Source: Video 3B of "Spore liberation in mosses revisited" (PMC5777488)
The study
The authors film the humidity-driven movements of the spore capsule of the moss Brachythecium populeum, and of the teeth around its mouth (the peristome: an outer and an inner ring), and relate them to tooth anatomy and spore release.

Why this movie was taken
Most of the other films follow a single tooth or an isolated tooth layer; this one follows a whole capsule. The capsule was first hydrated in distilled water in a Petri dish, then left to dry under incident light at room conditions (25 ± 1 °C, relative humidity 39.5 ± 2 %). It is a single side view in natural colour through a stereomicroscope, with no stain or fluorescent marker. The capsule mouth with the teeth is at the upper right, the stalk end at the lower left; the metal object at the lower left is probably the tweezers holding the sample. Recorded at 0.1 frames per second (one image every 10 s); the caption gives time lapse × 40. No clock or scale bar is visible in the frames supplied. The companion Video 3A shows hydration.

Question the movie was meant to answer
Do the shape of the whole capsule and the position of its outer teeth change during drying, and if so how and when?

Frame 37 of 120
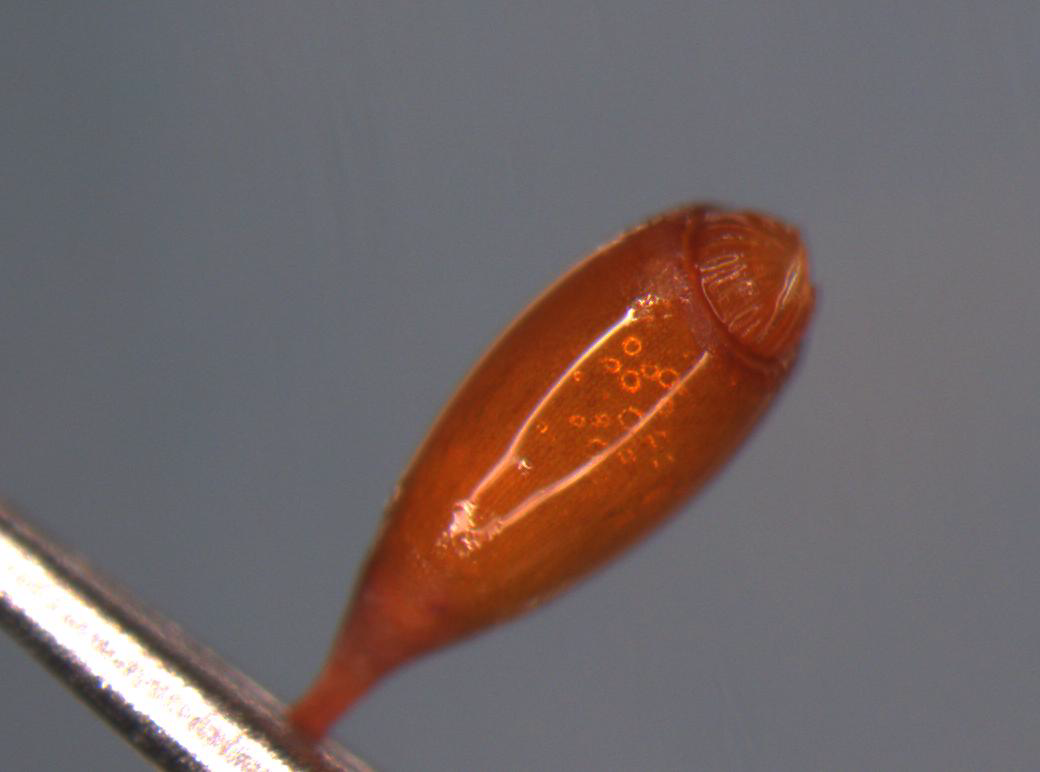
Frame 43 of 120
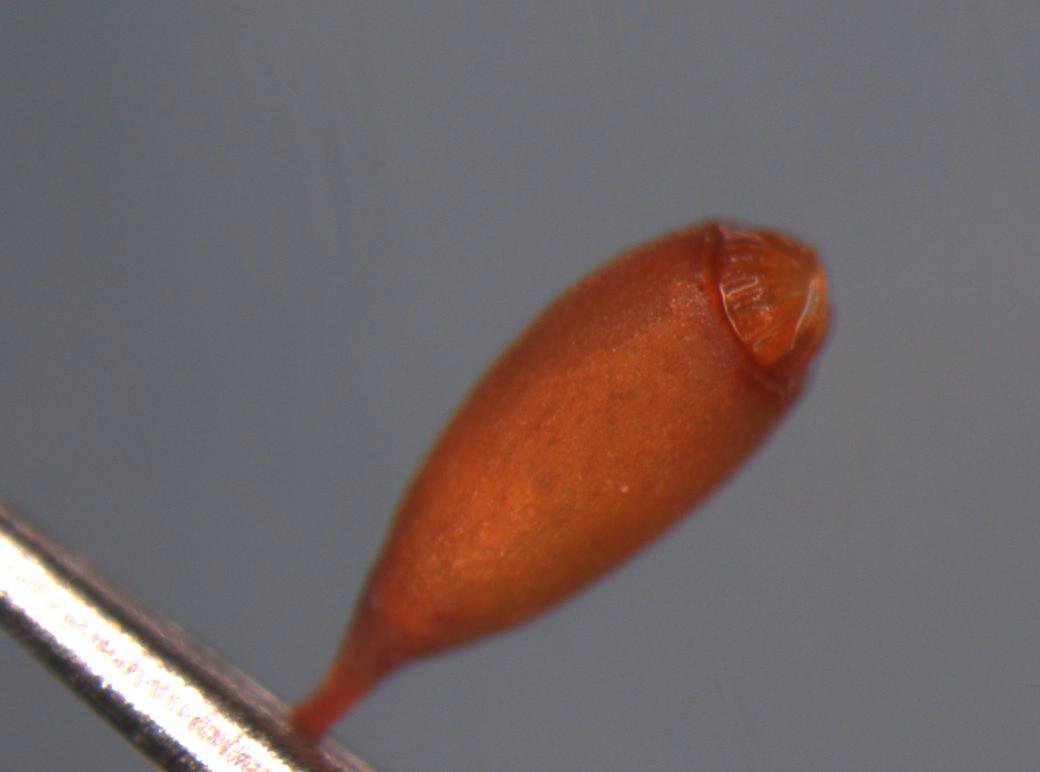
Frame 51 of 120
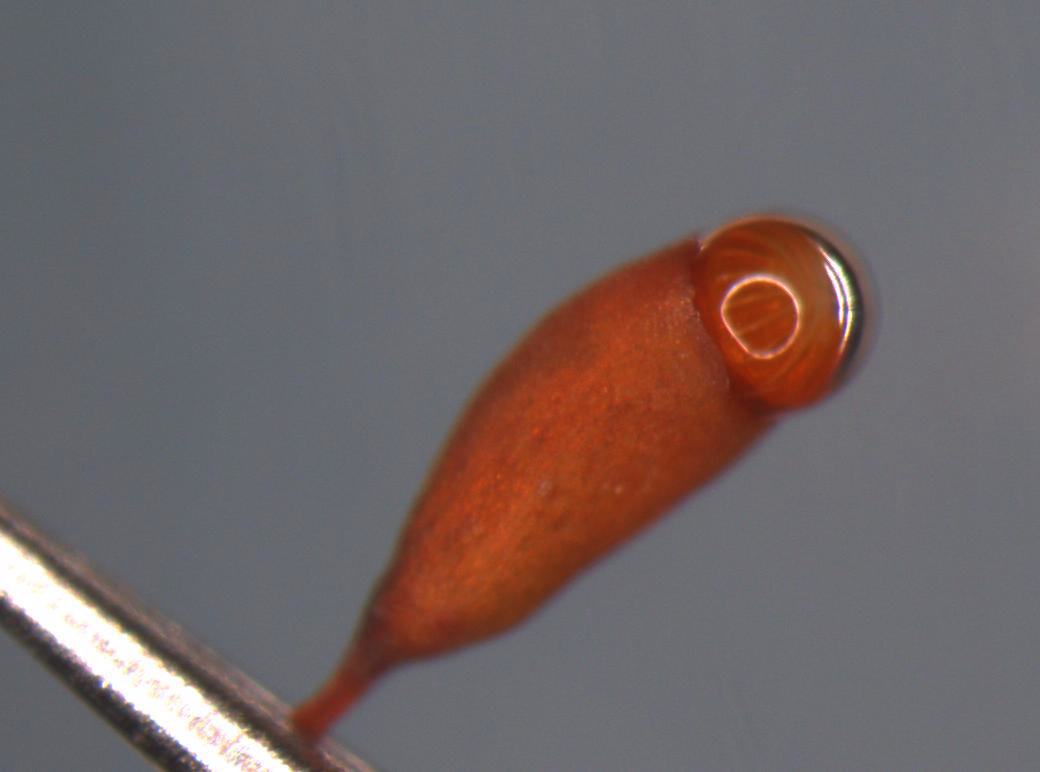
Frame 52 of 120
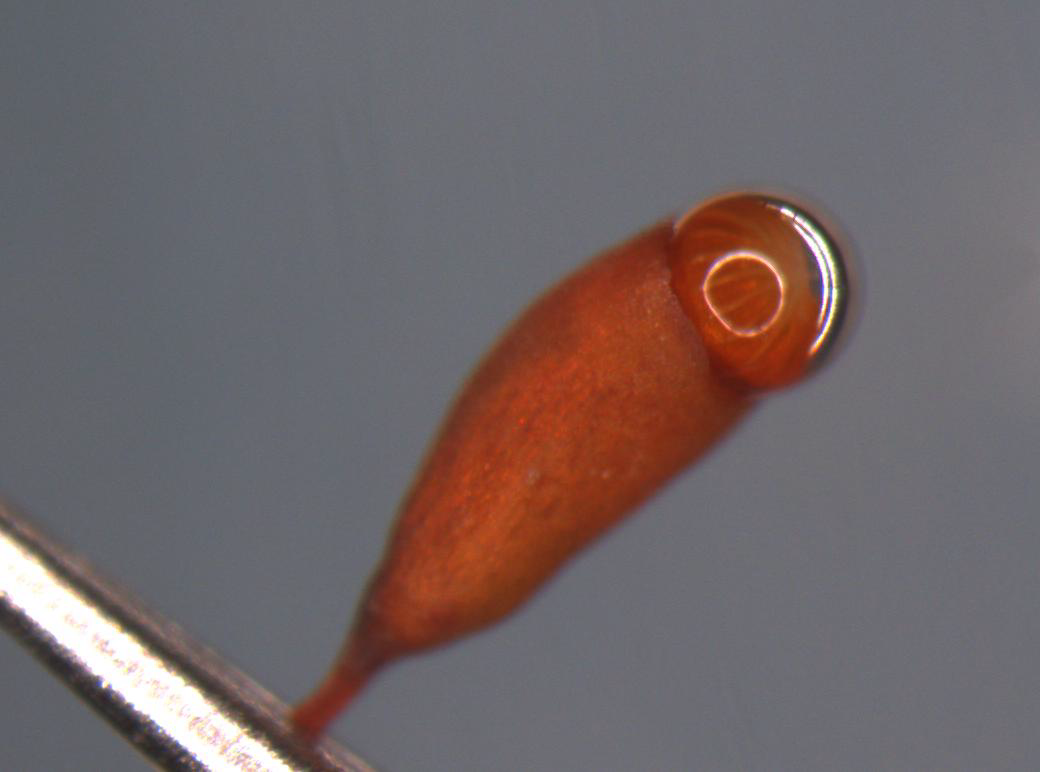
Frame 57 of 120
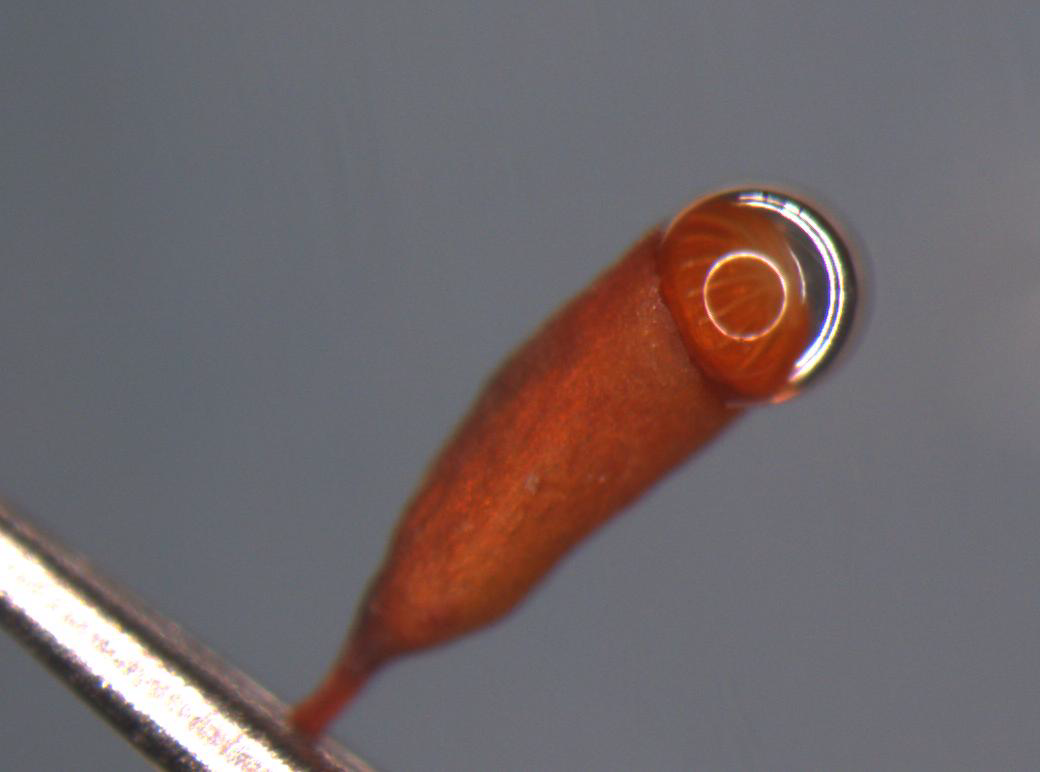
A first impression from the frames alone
The drying urn appears to wring liquid out of its own mouth. Seen: after the gloss on the urn has gone (by frame 41), a bead appears over the teeth at frame 45 and becomes a near-sphere by 51-55, while the urn narrows and its wall pattern closes up. My earlier outline estimate gave only a small fall in the summed volume of urn and bead. Established: air at about 40% relative humidity should not condense a drop on an object at room temperature. Inference: contraction of the wall pressurises the soaked-in liquid and drives it between the teeth. Expanding gas inside, or residual surface water gathering at the mouth, could contribute. The background mentions shape change and tooth movement but no expulsion of liquid.

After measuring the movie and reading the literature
Drying moss capsule squeezes water from its mouth
In the one soaked moss capsule filmed while drying, a bead of water grows over the closed teeth as the capsule narrows, and the authors already report and picture it as water squeezed out of the capsule.

A moss capsule soaked in water swells, and its teeth close over the mouth. This movie follows one such capsule as it dries. The first reader saw liquid bead over the closed teeth while the urn narrowed, and proposed that the shrinking wall wrings water out.

The tests that would prove the cause, such as dyed internal water or a punctured capsule, were not done and cannot be done from the film. What can be tested is whether the bead is real and when it grows. It is real, in 1 of 1 capsule. The urn's wet gloss goes between frames 39 and 40, separate teeth remain visible to 44, and a smooth bead covers them from 45, nearly spherical by 51-55. Taking the whole object at frame 44 as 1, the region beyond the rim is flat beforehand (0.079, 0.078, 0.074), then rises to 0.17 at frame 50 and 0.27 at frame 60. The urn falls from 0.93 to 0.79 and 0.50. A circle fitted to the tip, independent of the rim marks, grows from 92 to 114 pixels between frames 46 and 60.

The budget is rough. The bead recovers about 70% of the urn's loss over frames 44-50, but only 46% over 44-60. The rest is lost at an uneven rate, which evaporation plus inward buckling could explain but which I did not separate. The urn also narrowed for 40 frames with no bead, and jumps 10 pixels between frames 51 and 52.

Squeezing by the contracting wall remains the best explanation. Outside water is weaker because no gloss is left on the urn while the bead grows. Growing gas should hold the urn wide, though a contribution is untested. Condensation does not fit air at about 40% humidity in which the bead later dries.

The source paper already says this. Its Results state that "a water droplet is squeezed out of the capsule" through both rings of teeth during shrinkage. Figure 6B shows this sequence and names the droplet, Figure 8B shows the diameter falling fastest at about that time, and Figure 7 shows how much water open capsules absorb. The Discussion adds that the droplet may carry spores upward.

None of four other movies opened films a soaked capsule drying, so repetition is untested. Two later moss papers opened by word search do not mention the droplet. The first reader's observation and interpretation both hold for this capsule, but neither is new.

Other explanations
1. Outside water gathering at the mouth. For: a film covers the capsule until frame 39, and wet grooves remain among the teeth. Against: the bead grows over frames 45-60 with no glossy urn film left, to about 0.2 of the frame-44 volume. About 5% as main cause.
2. Growing gas inside pushing water out. For: ring-like bubbles enlarge early and are visible to about frame 41; they cannot be followed once the wall turns opaque, so a contribution is untested. Against: the urn narrows during expulsion. About 4% as main cause.
3. Condensation. Against: about 40% relative humidity under a lamp, and the bead later dries in the same air. Below 1%.
4. Added drop or splice. Against: tip radius grows gradually over about 15 frames; the single jump at 51-52 comes after the bead has rounded. Below 1%.

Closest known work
PMC5777488 (source paper, opened): same capsule, droplet and squeezing explanation. What is left is only an approximate volume budget from one capsule.
PMC10656297 (2023, Regmatodon; opened by word search): cites the source paper, no match for "droplet" or "squeez".
PMC6303758 (2018, humidity and spore release in nine mosses; opened by word search): no match for these words.

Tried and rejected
Whole-outline volume could not separate urn from bead, so rim points were marked by hand and then checked on pre-bead frames and with a rim-free circle fit. My first split used frame-55 rim marks for frames 52-54; marks made at 52 and 53 themselves give a slightly smaller step. I also first described the loss as steady evaporation; the rates per interval are uneven, so that is withdrawn. Splice or added drop rejected. Two searches showed no other droplet report among titles and openings.

